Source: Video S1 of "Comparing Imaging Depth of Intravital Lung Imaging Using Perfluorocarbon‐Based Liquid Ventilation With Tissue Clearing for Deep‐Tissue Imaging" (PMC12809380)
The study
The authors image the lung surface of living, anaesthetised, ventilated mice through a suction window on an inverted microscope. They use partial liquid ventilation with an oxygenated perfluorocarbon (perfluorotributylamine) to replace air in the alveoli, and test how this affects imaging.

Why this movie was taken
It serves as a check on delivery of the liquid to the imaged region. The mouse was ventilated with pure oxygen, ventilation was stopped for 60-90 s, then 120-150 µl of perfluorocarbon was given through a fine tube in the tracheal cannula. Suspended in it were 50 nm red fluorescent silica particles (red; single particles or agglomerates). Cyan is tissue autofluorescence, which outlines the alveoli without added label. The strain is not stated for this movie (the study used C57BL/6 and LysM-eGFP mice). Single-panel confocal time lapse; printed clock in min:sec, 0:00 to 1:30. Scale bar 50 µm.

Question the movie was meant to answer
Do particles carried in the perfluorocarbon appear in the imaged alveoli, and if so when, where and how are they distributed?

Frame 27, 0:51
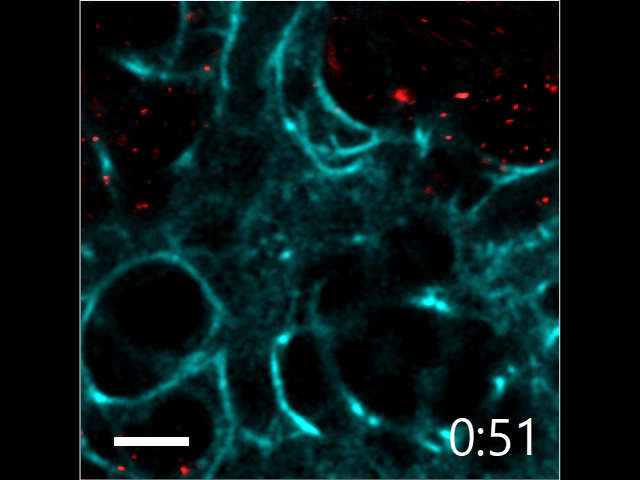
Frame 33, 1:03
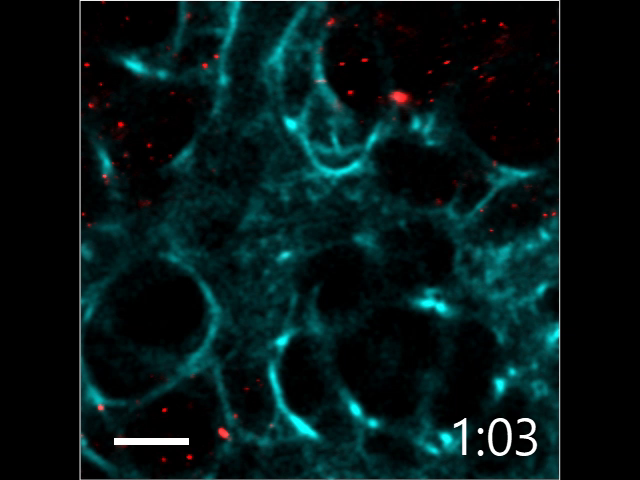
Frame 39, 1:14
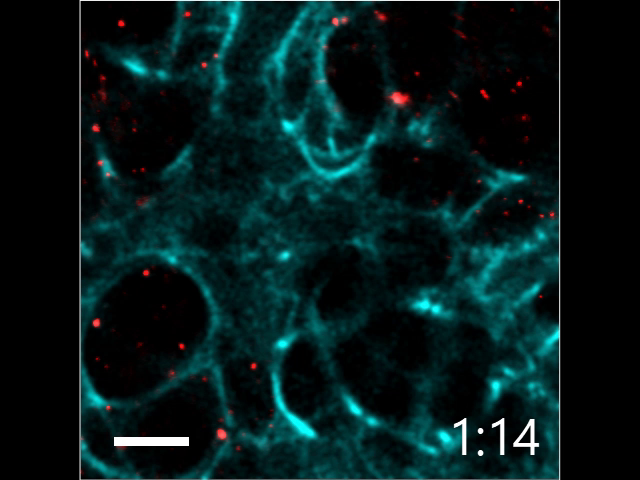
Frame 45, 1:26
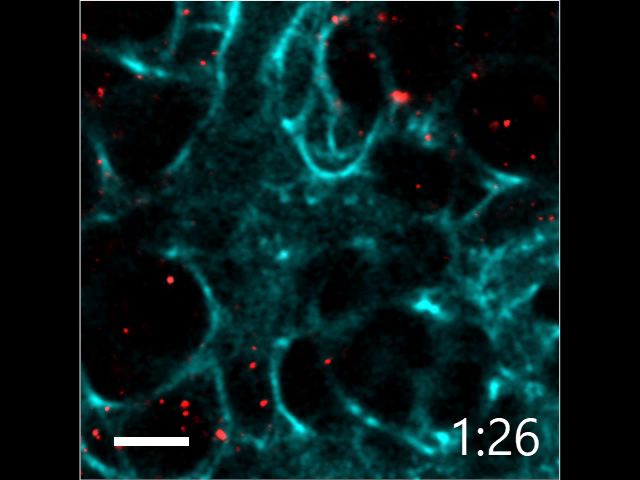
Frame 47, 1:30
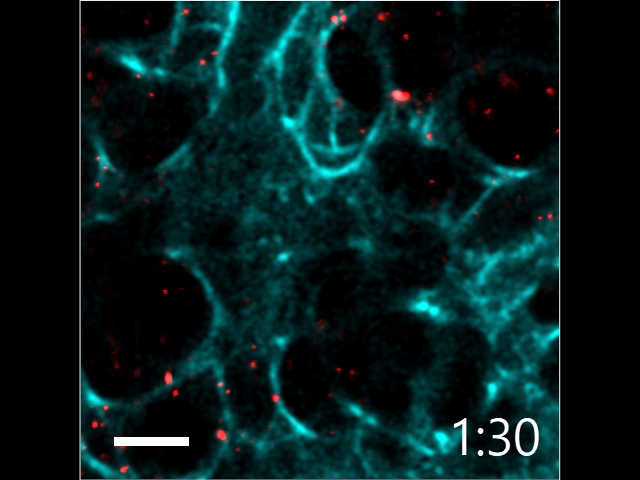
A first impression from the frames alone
A sac that contained particles becomes nearly particle-free while its neighbour stays loaded. Seen: this lumen holds particles at 0:45, 0:53, 1:03 and 1:07. From 1:08 it is a sharply bounded, very dark oval with few or no particles inside, although many remain just across the reappearing septum and some recur at its upper rim. Inference: a gas pocket may have moved in and pushed liquid out, the returning septum may have isolated it from flow, or its particles may have settled or stuck. It suggests delivery to a single sac can reverse within seconds. Sampling of sparse moving particles is the main alternative.

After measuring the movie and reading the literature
One lung air sac loses its drifting particles
In one air sac of one living mouse lung, drifting red particles became less than half as common within about 20 seconds while three other sacs in the same view lost fewer or none; the fall was gradual, a few particles still appeared, and its cause is untested.

What could not be tested comes first: this is one plane of one movie, without a gas/liquid contrast or depth information, so the cause stays open. The one available test of settling, a search for particles gathering around the sac's edge, came out negative.

What is seen is a loss of drifting particles from one sac. Whole-oval counts fell from 36 in 8 frames to 23 in 12, a ratio of 0.43. In the core, bright particles fell from 15 in 8 frames to 2 in 12, and 10 of 12 late frames had none. The detector found nothing before instillation and recovered 235 of 240 artificial spots. The first reader was thus right about bright particles in the centre. The claim fails as a sharp event: the best changepoint is frame 34, two bright agglomerates are back at frame 37, and with sensitive detection none of the 12 late frames is empty.

The loss is more selective than ordinary thinning. Bright core counts fell to 0.09 of the early level in the oval, against 1.20, 0.92 and 0.67 in three other lumens. Only 1 of 44 well-loaded, non-overlapping mask positions fell as much. Against this, the whole-area contrast with the neighbour is not significant, the sac was picked because it looked empty, and the core analysis came after seeing the data.

The 'reappearing septum' is partly a motion effect: from about frame 25 the tissue alternates between two positions on successive frames, which I infer is ventilation sampled about every two seconds. The lumen also narrows, but that does not explain the loss. Pixels that remain dark throughout still go from 3.0 to 0.83 particles per frame. A shift in depth remains possible.

My leading account, held at about 55%, is that this sac exchanges less with the supply while its particles leave the plane. Streaked particles disappear from the oval (2 of 26, then 0 of 15) but persist next door (4 of 24), which fits but proves little. A gas pocket is less likely because particles remain inside through frame 43, but it is not excluded.

The authors report wall adhesion and a later reduction of agglomerates in this same video, and Figure 1F shows this sac almost empty at five minutes. Their earlier paper describes settling on walls and clearance over 30 minutes. What remains new is small: an early, selective loss in one sac, unexplained. Figure S2's image could not be opened.

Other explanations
1. Sampling of a sparse suspension plus choice of the emptiest sac, about 20%. FOR: 0-8 particles per frame; whole-oval against neighbour is not significant (p=0.28); chosen post hoc; 10% of all non-overlapping positions fell as much. AGAINST: only 1 of 44 well-loaded positions did; core contrast p=0.0004 to 0.007, uncorrected.

2. Changing optical section, about 12%. FOR: alternating septum, brightening septum, flood-filled lumen area 4195 to 3055 px. AGAINST: in the 1929 px that stay dark in every frame 28-47 the count still falls from 3.0 to 0.83 (p=0.003); density per dark area falls 1.52 to 0.70 per 1000 px; count against area controlling for time is rho -0.16, count against time controlling for area -0.52. In-plane narrowing is thus not the cause. A change of depth cannot be tested.

3. Gas displaced the liquid, about 8%. FOR: selective loss; at 5 min this sac and the right-hand alveolus are dark, sharp-walled and nearly particle-free inside. AGAINST: particles lie inside at frames 37 and 40-43; no moving edge seen by eye; the authors state lumens stayed filled. Gas and liquid cannot be told apart here.

4. Septum sealed the sac, about 5%. FOR: septum brightens; no late streaks. AGAINST: its return at frame 36 is one phase of an alternation; closure in 3D untested.

5. Bleaching or detection loss: rejected (235/240 recovery; right lumen unchanged, ratio 0.97).

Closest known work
Nearest: PMC6768543 (passages opened). Same group, 50 nm red silica in FC-43, mouse intravital microscopy; agglomerates settle on the alveolar wall and about half are gone after 30 min; agglomerates did not change position before disappearing. Differs: z-stacks over minutes, settled particles, no single-sac loss of drifting particles within seconds.
PMC12809380 (source, opened): reports fewer agglomerates over time in this same movie. What is left as new: only the early, sac-selective loss in 1 sac, cause unknown.
PMC8949128 (passages opened): chip model of particle transport and settling under rhythmic wall motion.
PMC6283896 (passages opened): fate of residual gas in lamb lungs filled with perflubron, whole-lung scale.
PMC7917580 (search summary only): particle tracks in an alveolar chip.

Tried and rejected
My first draft attributed the fall partly to in-plane narrowing and wall settling; both were then tested and not supported (always-dark pixels 3.0 to 0.83, partial rho -0.16, flat rim band). It also called the fall unselective; the core counts contradict that. Rejected: abrupt emptying at frame 36; wholly particle-free oval at the sensitive threshold (0 of 12 frames); motion phase as sole cause; bleaching. In-plane drift is about 2 px in x by frame 47. Streak counts are too small to test flow.

